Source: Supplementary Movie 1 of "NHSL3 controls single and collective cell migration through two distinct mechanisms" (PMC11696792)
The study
The authors lower or remove NHSL3, a member of the Nance-Horan syndrome protein family, in cultured human breast epithelial cells, and test what it does when cells migrate singly or as a sheet.

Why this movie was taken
It belongs to the first test, on single cells. MCF10A cells (untransformed human breast epithelial line) were transfected with siRNA pools and dissociated cells were filmed on fibronectin-coated dishes. Left panel, siCTRL: control siRNA. Right panel, siNHSL3: siRNA against NHSL3. Images are greyscale transmitted light with no fluorescent marker. Blue lines are the paths of cells tracked by hand, added to the images. Not every cell in view need be tracked. The methods give one image every 10 min; the printed clock (h:min) runs from 00:00 to 06:30 over 40 frames. Scale bar 20 µm.

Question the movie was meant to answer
Does lowering NHSL3 change how single MCF10A cells move, in the shape of their paths, how well they keep a direction, or their speed?

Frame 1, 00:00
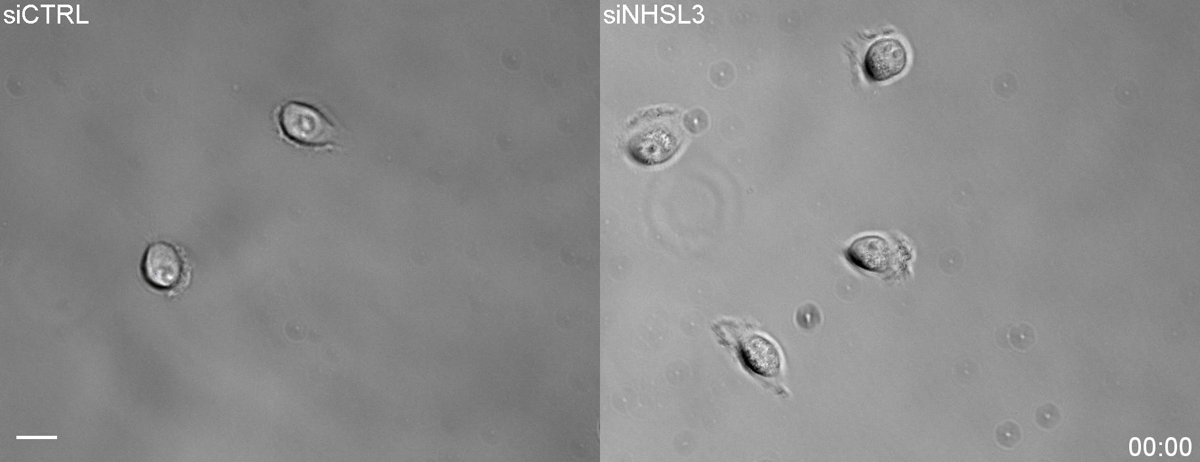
These are single MCF10A breast epithelial cells, separated from their neighbours and crawling on fibronectin. With no junctions to hold or steer them, each must polarise by itself. In migrating cells generally, Rac1 activates the WAVE complex, which drives Arp2/3 to build branched actin and push out a flat lamellipodium; integrins grip the fibronectin, and myosin contraction pulls the body forward and releases the rear. How long one front survives before another replaces it largely sets how straight the path is. Other work links NHS-family proteins to WAVE regulation at this edge, and NHSL1 restrains migration there, so losing NHSL3 could plausibly alter front stability, speed or both. The direction of any effect cannot be assumed.

At the start, cells in both conditions are attached and many already look polarised. In the siNHSL3 panel, the cell in the close-up carries a folded, ruffling margin on one side of its rounded body and tapers opposite, and the lowest cell has a ruffled front with a thin tail behind. The two control cells are compact, with narrower irregular margins. NHSL3-depleted cells can therefore still make protrusions, assuming the knockdown worked. No paths are drawn yet, and with two control and four depleted cells, differences in shape may be only momentary.

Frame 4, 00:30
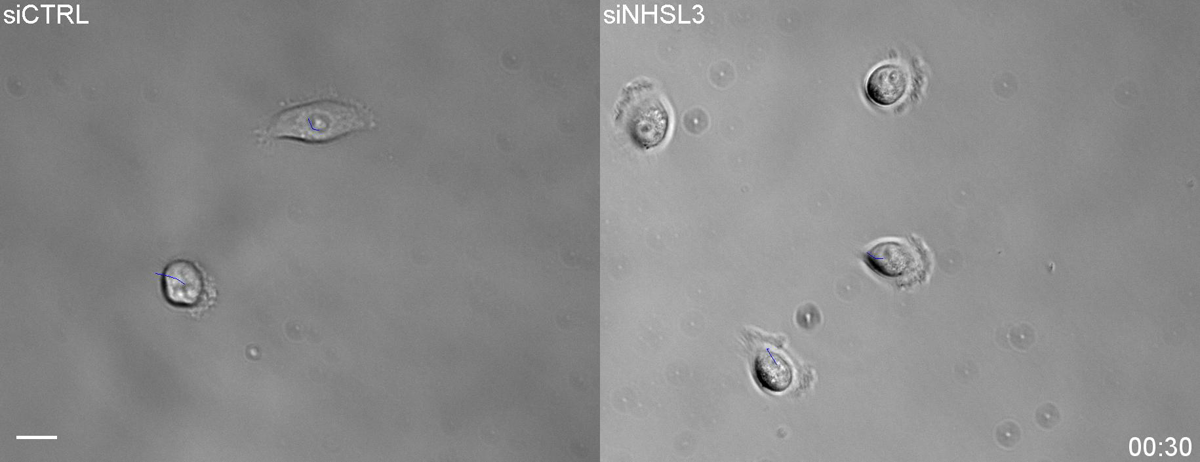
Cells in both conditions are now crawling, and those that hold one front make headway while those whose fronts compete or relocate change course. The lower control cell keeps its ruffled margin on one side and follows it about 15 µm, roughly 0.5 µm/min. The upper control cell instead flattens into a spindle with protrusions at both ends; its track barely leaves the start, as expected if opposing traction largely cancels.

Among siNHSL3 cells, the middle one holds its ruffled front and tapered rear and advances steadily. The uppermost cell's ruffle swings around its body to the opposite side. The lowest stretches, rounds up and ruffles at its former tail, then carries protrusions at both ends, so the front noted at the start did not predict its travel. Probably Rac–Arp2/3 activity and adhesion are being redistributed, with contraction pulling in the losing end.

Stable and shifting fronts occur in both panels, so half an hour shows no NHSL3 effect.

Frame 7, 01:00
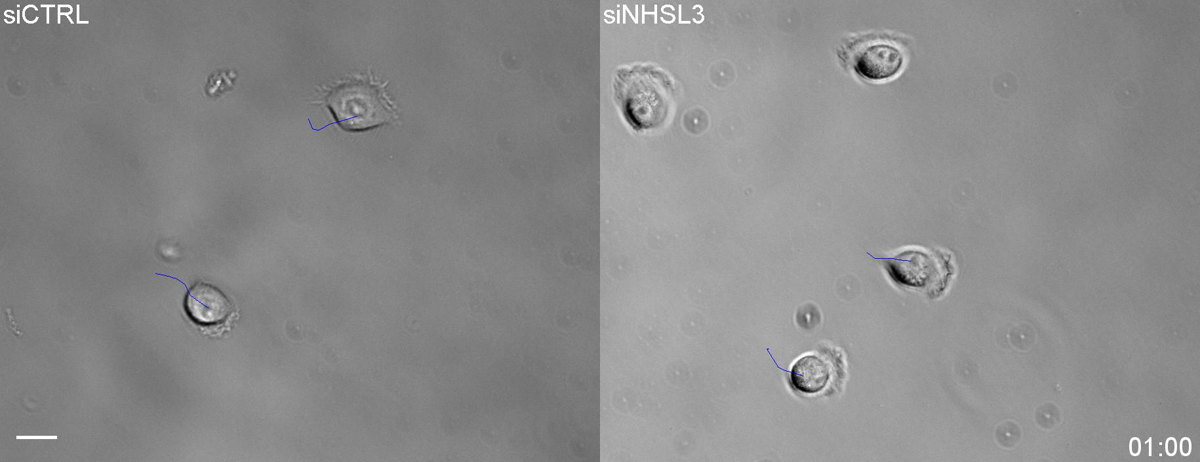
Competing fronts have resolved into one in two tracked cells, one in each condition, and both now move off. The upper control cell pulls in one end of its spindle within about 10 min, then spreads a broad, spiky fringe ahead of a smooth trailing edge and travels about 20 µm. That supports opposing traction as the reason it stalled: once one adhesion site releases, probably through myosin contraction, the remaining front can pull. The lowest siNHSL3 cell similarly loses one of its two ruffles, rounds up and bends its path toward the survivor.

The lower control cell and the middle siNHSL3 cell keep the fronts they had, each with a body-length or less of steady advance, roughly 0.5–0.6 µm/min. The uppermost siNHSL3 cell, untracked, again moves its ruffle to the opposite side, passing through an elongated shape, and shifts only modestly.

NHSL3-depleted cells can thus both hold and switch a front; speeds overlap with controls, so no difference is evident yet.

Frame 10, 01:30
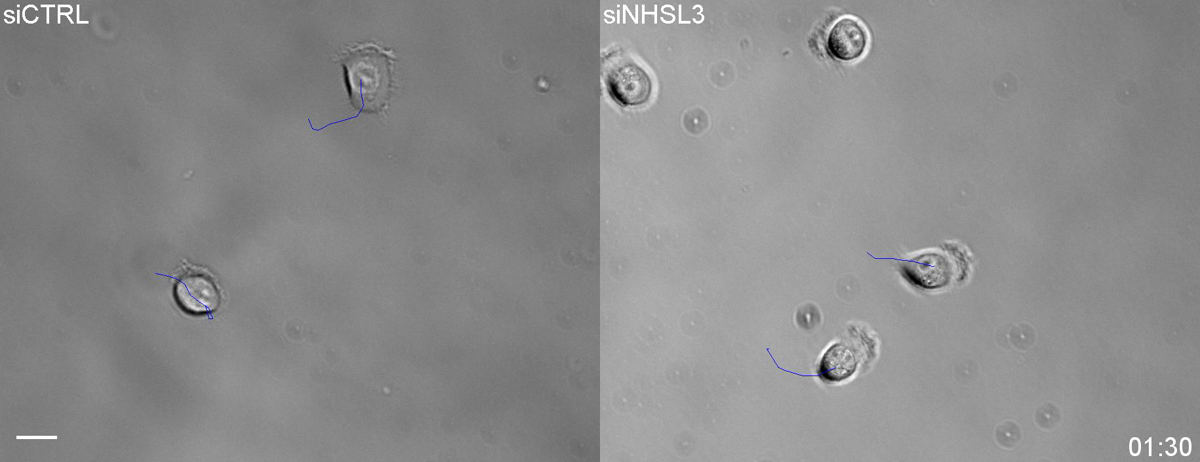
The lower control cell reverses its polarity. It follows its ruffled front until about 01:10, then by 01:20 extends a protrusion from its former rear back along its own path. By 01:30 the ruffles sit on that side and the body has doubled back. Probably Rac–Arp2/3 activity fell at the old front and contraction drew the body toward the new adhesions. With no neighbour touching it, contact is an unlikely trigger. The upper control cell makes a sharp turn as its fringe shifts around its margin, yet still covers about 18 µm.

The two tracked siNHSL3 cells keep their fronts. The lowest stretches, shortens and curves gently, advancing roughly 16 µm, while the middle one manages only about 11 µm, so a stable front does not guarantee speed. The two untracked depleted cells also shift 15–20 µm, the leftmost behind a persistent ruffle.

Control paths now turn more sharply, hinting at greater persistence after depletion, but one reversal among so few cells cannot establish it.

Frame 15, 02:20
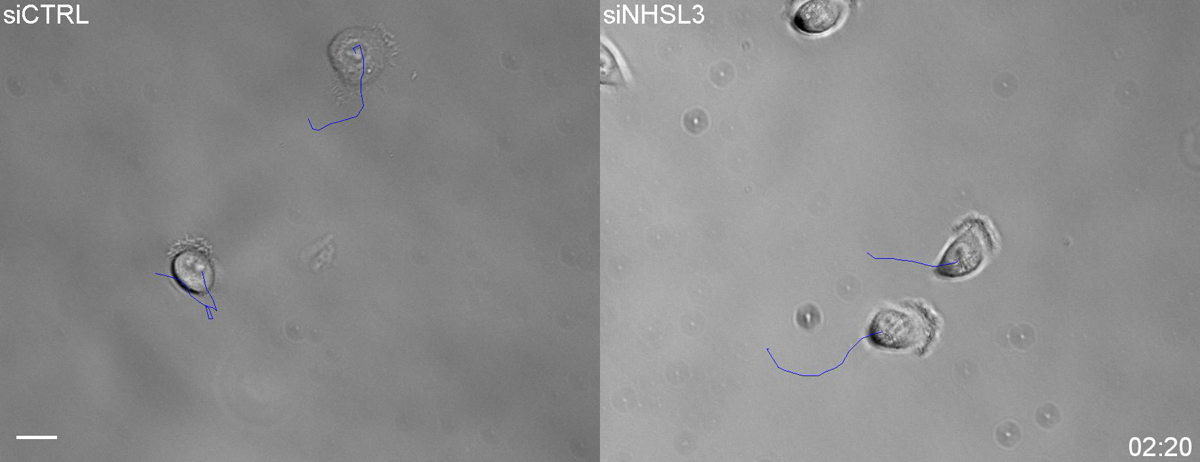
The two tracked siNHSL3 cells steer by reshaping a front they keep, while both controls lose or relocate theirs. The lowest depleted cell goes through two rounds of stretching and shortening, long and tapered at 01:40 and 02:10, compact by 01:50 and 02:20. The ruffled front probably keeps gripping while myosin contraction periodically frees the rear. It covers about 30 µm, roughly 0.6 µm/min, in a smooth curve. The middle cell gains only about 12 µm as its ruffle swings partway around its leading side, turning the body axis.

The lower control's reversal noted at 01:30 did not hold: its ruffles are back on the opposite side by 01:40, then it stretches and re-forms a front on the other side from 01:50, ending only about 10 µm away. The upper control advances about 15 µm, then flattens by 02:20 with fringes on several sides, suggesting split protrusive activity.

This strengthens the hint of greater persistence after depletion, but gives no consistent speed difference from so few cells.

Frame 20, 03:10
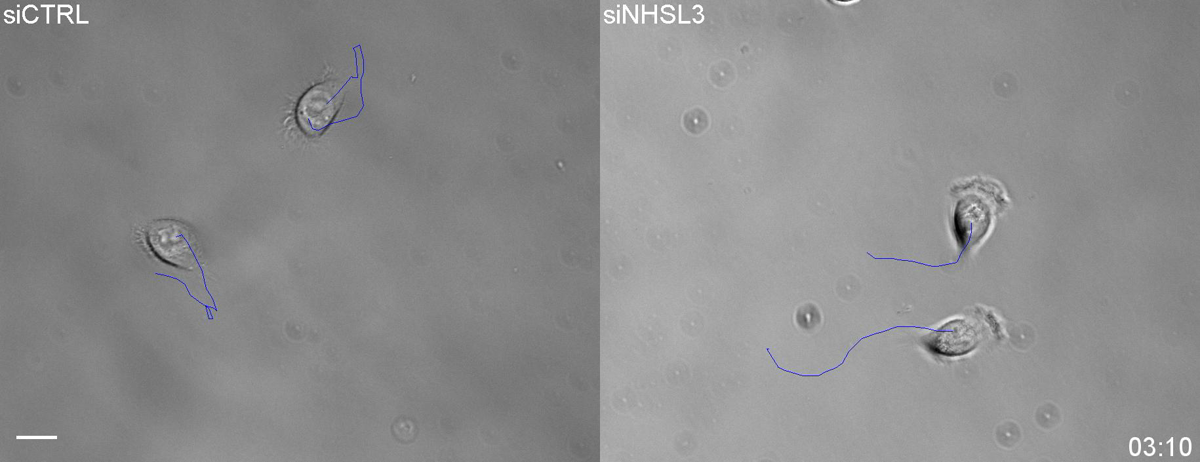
The upper control cell resolves the split activity seen at 02:20 by reversing. By 02:30 it has contracted from its flattened state and heads back beside its own path. It then stretches, cuts diagonally across the bend it made earlier, compacts again by 03:00 and carries its fringe ahead, covering about 30 µm yet ending near its starting point. Probably Rac–Arp2/3 activity won out on the former rear side, and myosin contraction released the old front.

The lower control cell now keeps its ruffled front for most of the interval and travels a little over 20 µm on a fairly straight course, the fringe sliding around one flank only near the end. Control cells can therefore persist too, which tempers the contrast drawn earlier.

Both tracked siNHSL3 cells keep their fronts: the middle one advances about 20 µm along its new axis, and the lowest about 35 µm with its tapered rear following. The untracked uppermost depleted cell behaves differently: its ruffle has moved to the opposite flank by 02:30, just before the cell slips out of view. Speeds overlap between conditions; the clearest difference remains the control reversals, from two tracked cells each.

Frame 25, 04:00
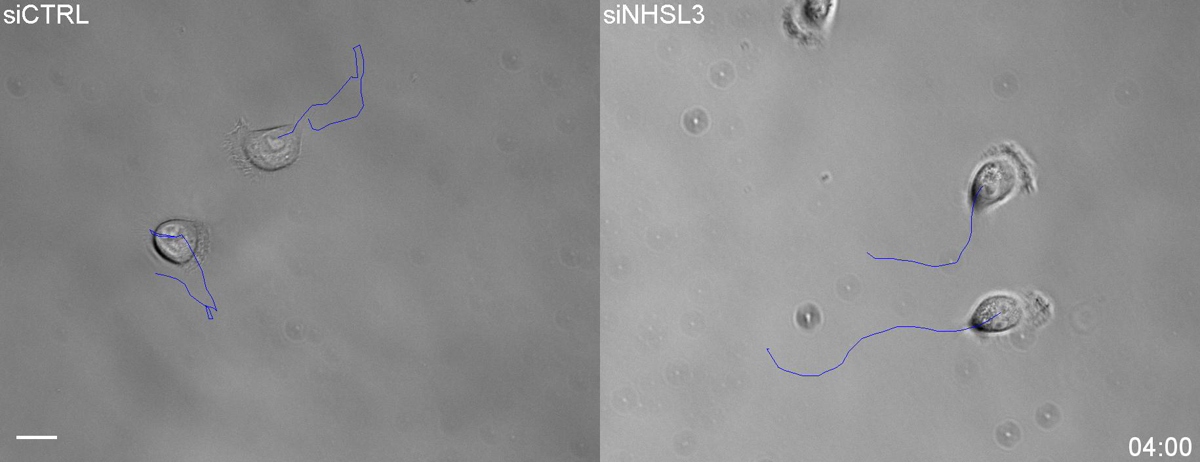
The lower control cell reverses again, while both tracked siNHSL3 cells turn without giving up their fronts. That control advances about 12 µm and is stretched by 03:40. By 03:50 a ruffled fringe sits on its former rear, and by 04:00 the rounded body has moved roughly 10 µm back along its path. Probably Rac–Arp2/3 activity built a new lamellipodium there as the old front lost its grip, and myosin contraction then drew the body across.

The upper control instead holds its spiky fringe on one side, spreads into a fan and covers about 30 µm on a nearly straight course, so normal NHSL3 levels do not prevent persistence.

The tracked depleted cells each advance about 20–25 µm. The middle one's ruffle slides partway around the leading side and its path bends after it, while the lowest lengthens, then shortens as its tail follows. A depleted cell, almost certainly the uppermost one that left earlier, comes back at the same place, with fringe and then ruffle leading from 03:30. It too has reversed, so depletion does not rule this out.

The fastest cell here is a control, so persistence, not speed, remains the likelier difference, resting on few cells.

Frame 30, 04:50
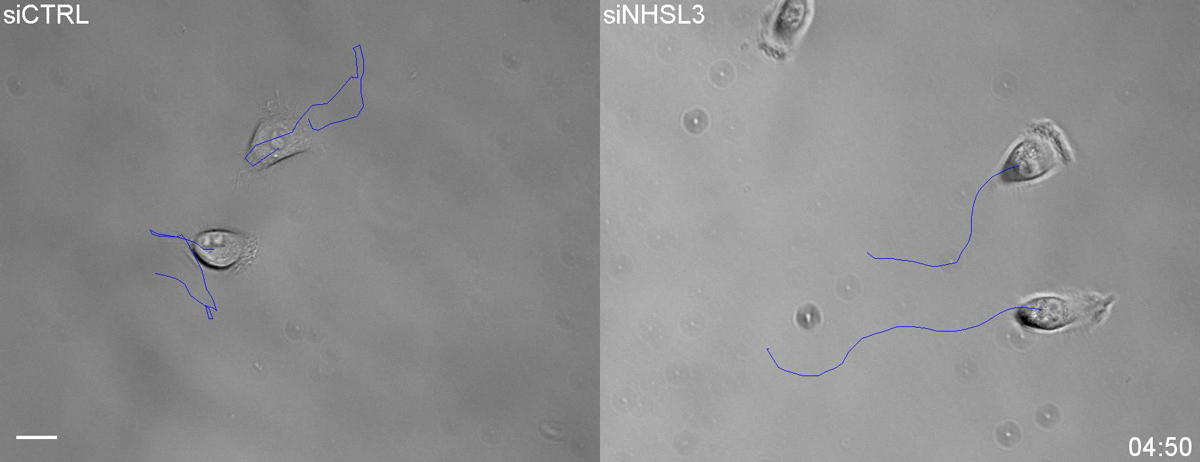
The upper control cell reverses again, so the front noted at 04:00 did not last. It advances about 15 µm, and by 04:20 is stretched with fringes at both ends and stalls. By 04:40 it is compact with a fringe on its former rear, and by 04:50 the body lies back over its own path. The order, competing ends and then shortening toward one, suggests that Rac–Arp2/3 activity built a rival front and myosin contraction pulled in the loser.

The lower control instead commits to its new front, following it a little over 20 µm after the 04:00 reversal.

Both tracked siNHSL3 cells keep their fronts, gaining about 20–25 µm, roughly 0.4–0.5 µm/min. The middle cell carries a broad ruffle with a tapering rear; the lowest narrows and extends its front well ahead of the body. Depletion therefore leaves protrusion and rear retraction working. Speed overlaps the lower control's, and persistence remains the clearer difference, from two tracked cells per condition.

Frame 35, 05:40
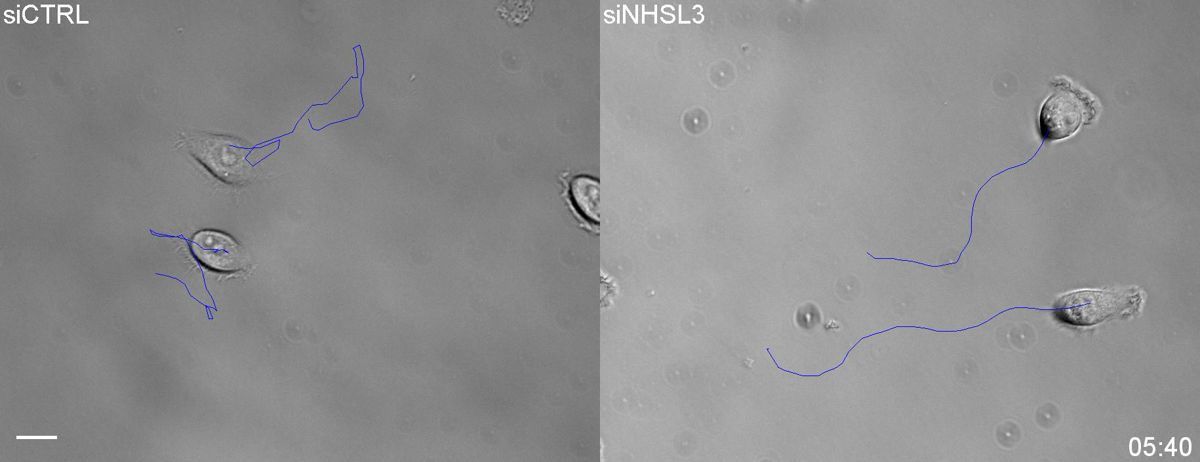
Both control cells lose their fronts again, while the two tracked siNHSL3 cells keep theirs. The upper control undoes the reversal noted at 04:50: by 05:10 it has spread into a disc with fringe around much of its margin, then protrudes on the opposite side and travels roughly 25 µm that way. The lower control stretches with protrusions at both ends at 05:10, rounds up and ruffles on its earlier leading side by 05:30, then slips back, with almost no net gain. Probably Rac–Arp2/3 activity is splitting between rival edges, so traction cancels or flips.

The tracked depleted cells each advance about 20–25 µm. The middle one's ruffle slides around its leading side by 05:10–05:20 and its path bends after it; the lowest lengthens, then draws in its tapered rear.

The untracked uppermost depleted cell, however, reverses once more. At 05:20 its ruffle survives only along one flank and at the leading tip; by 05:30 that end is smooth and rounded, and the cell backs out of view by 05:40. Depletion therefore does not abolish front switching, though the tracked paths still favour greater persistence.

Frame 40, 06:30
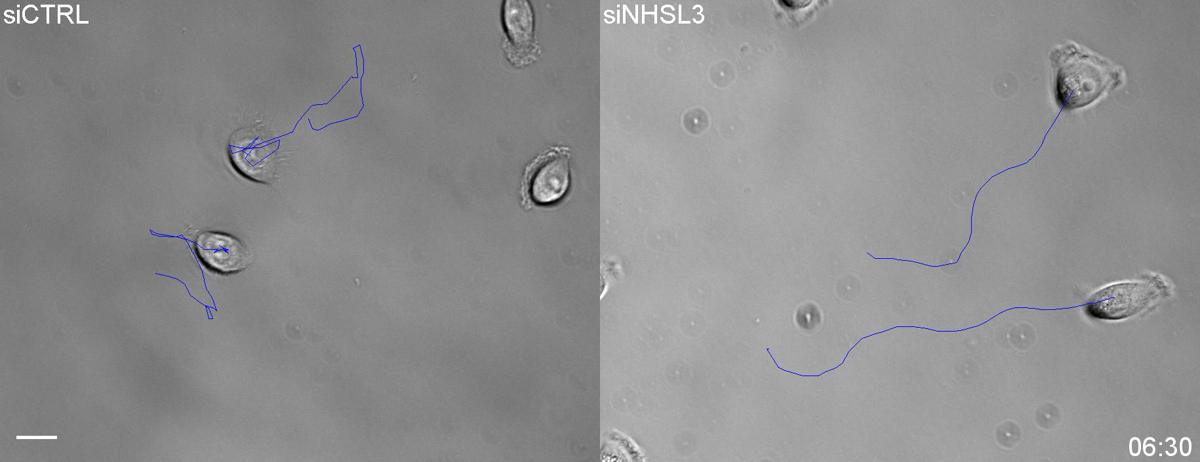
The control cells still fail to settle on a front, whereas the tracked siNHSL3 cells hold theirs. The upper control spreads with fringe around much of its margin by 06:00, elongates, then compacts by 06:20 behind a smooth new rear, reversing once more. The lower control repeatedly stretches and rounds with almost no net gain. Probably rival Rac–Arp2/3 sites keep competing, and contraction pulls in whichever loses. Two untracked controls entering the field, however, follow stable ruffles about 20 µm.

The middle depleted cell advances 20–25 µm as its ruffle broadens into a fan. The lowest slows to about 12 µm, elongating until 06:20 before its rear catches up. A depleted cell, probably the uppermost, re-enters ruffle first by 06:20, so it seems to have reversed again.

From start to finish, tracked controls end only about 30–35 µm away, against roughly 130 and 175 µm after depletion. With overlapping speeds, this favours greater persistence, so NHSL3 may normally permit front switching. Two tracked cells per condition only illustrate that, the untracked cells blur it, and no molecule was imaged.

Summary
A lone MCF10A cell moves by ruffling out a front that grips fibronectin while the rear is pulled in, probably through Rac–Arp2/3 protrusion and myosin contraction. Its path depends on how long that front outlasts its rivals. At 00:00 cells in both conditions were attached and protruding. By 01:00 the upper control and the lowest siNHSL3 cell had resolved competing ends into one front.

The tracked controls then kept losing polarity. The lower reversed by 01:30 and 04:00, and the upper by 02:30 and 04:50, typically after stretching or spreading with fringe on several sides. Straight runs, such as the upper control's up to 04:00, did not last, and both were still wavering at 06:30.

After 01:00 the tracked siNHSL3 cells kept their fronts. The middle one turned as its ruffle slid around the leading side; the lowest lengthened and then drew in its tail. They ended about 130 and 175 µm from their starts, against 30–35 µm for controls. The untracked uppermost depleted cell instead reversed repeatedly: it left the field, came back by 03:30, backed out again by 05:40 and probably returned by 06:20.

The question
Partly. In the tracked cells, NHSL3 depletion goes with smoother paths and better-kept direction, not with clearly faster movement. The frames at 03:10, 04:50 and 06:30 show it: control paths double back and tangle, while depleted paths curve gently onward. By estimate from the drawn paths, net distance is about 0.8–0.9 of path length after depletion and about 0.2 or less in controls; mean speeds overlap at about 0.4–0.6 µm/min.

Only two hand-tracked cells represent each condition, knockdown is not shown, and the untracked cells blur the contrast: a depleted cell switched fronts several times, while untracked controls held theirs for about an hour (06:30). The study's sister movies of NHSL3 knockout MCF10A clones and of depleted hTERT-HME1 cells again show smoother tracks than their controls, from few cells each. One knockout cell there curves smoothly all the way back to its start, so net distance alone can hide persistence. The relative NHSL1 behaves similarly: its depletion increases persistence in MCF10A cells (PMC10272187), and its loss in B16-F1 cells raises both persistence and speed (PMC8478917).

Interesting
1. The control cells often reverse along nearly the same axis (02:30, 04:00, 04:50), returning within a cell width of their own path for about 10–20 µm before diverging. They may follow matrix they deposited: isolated MDCK cells leave fibronectin- and laminin-containing footprints that draw them back (PMC8257581). Or they may simply flip along a fixed axis. The partial retracing is visible, its cause uncertain. Stain the trails, or seed cells on matrix conditioned by others, and compare return angles.

2. Depleted cells turn by sliding an existing ruffle around the leading side (middle cell, around 03:10 and 05:20), while controls often build a rival at the rear. Steering a front and replacing it may be separable, with NHSL3 affecting mainly replacement. This holds for the tracked cells only, since the untracked uppermost depleted cell did replace its front. Image a Rac biosensor, then re-express siRNA-resistant NHSL3.

3. The wandering upper control often has a thin, spiky fringe (01:00, 03:10), whereas persistent cells, including untracked controls at 06:30, carry compact, folded ruffles. Front architecture might predict persistence whatever the treatment. Low confidence, because the lower control and the reversing depleted cell also ruffle. Label F-actin and Arp2/3 live in many cells and correlate front shape with its lifetime.

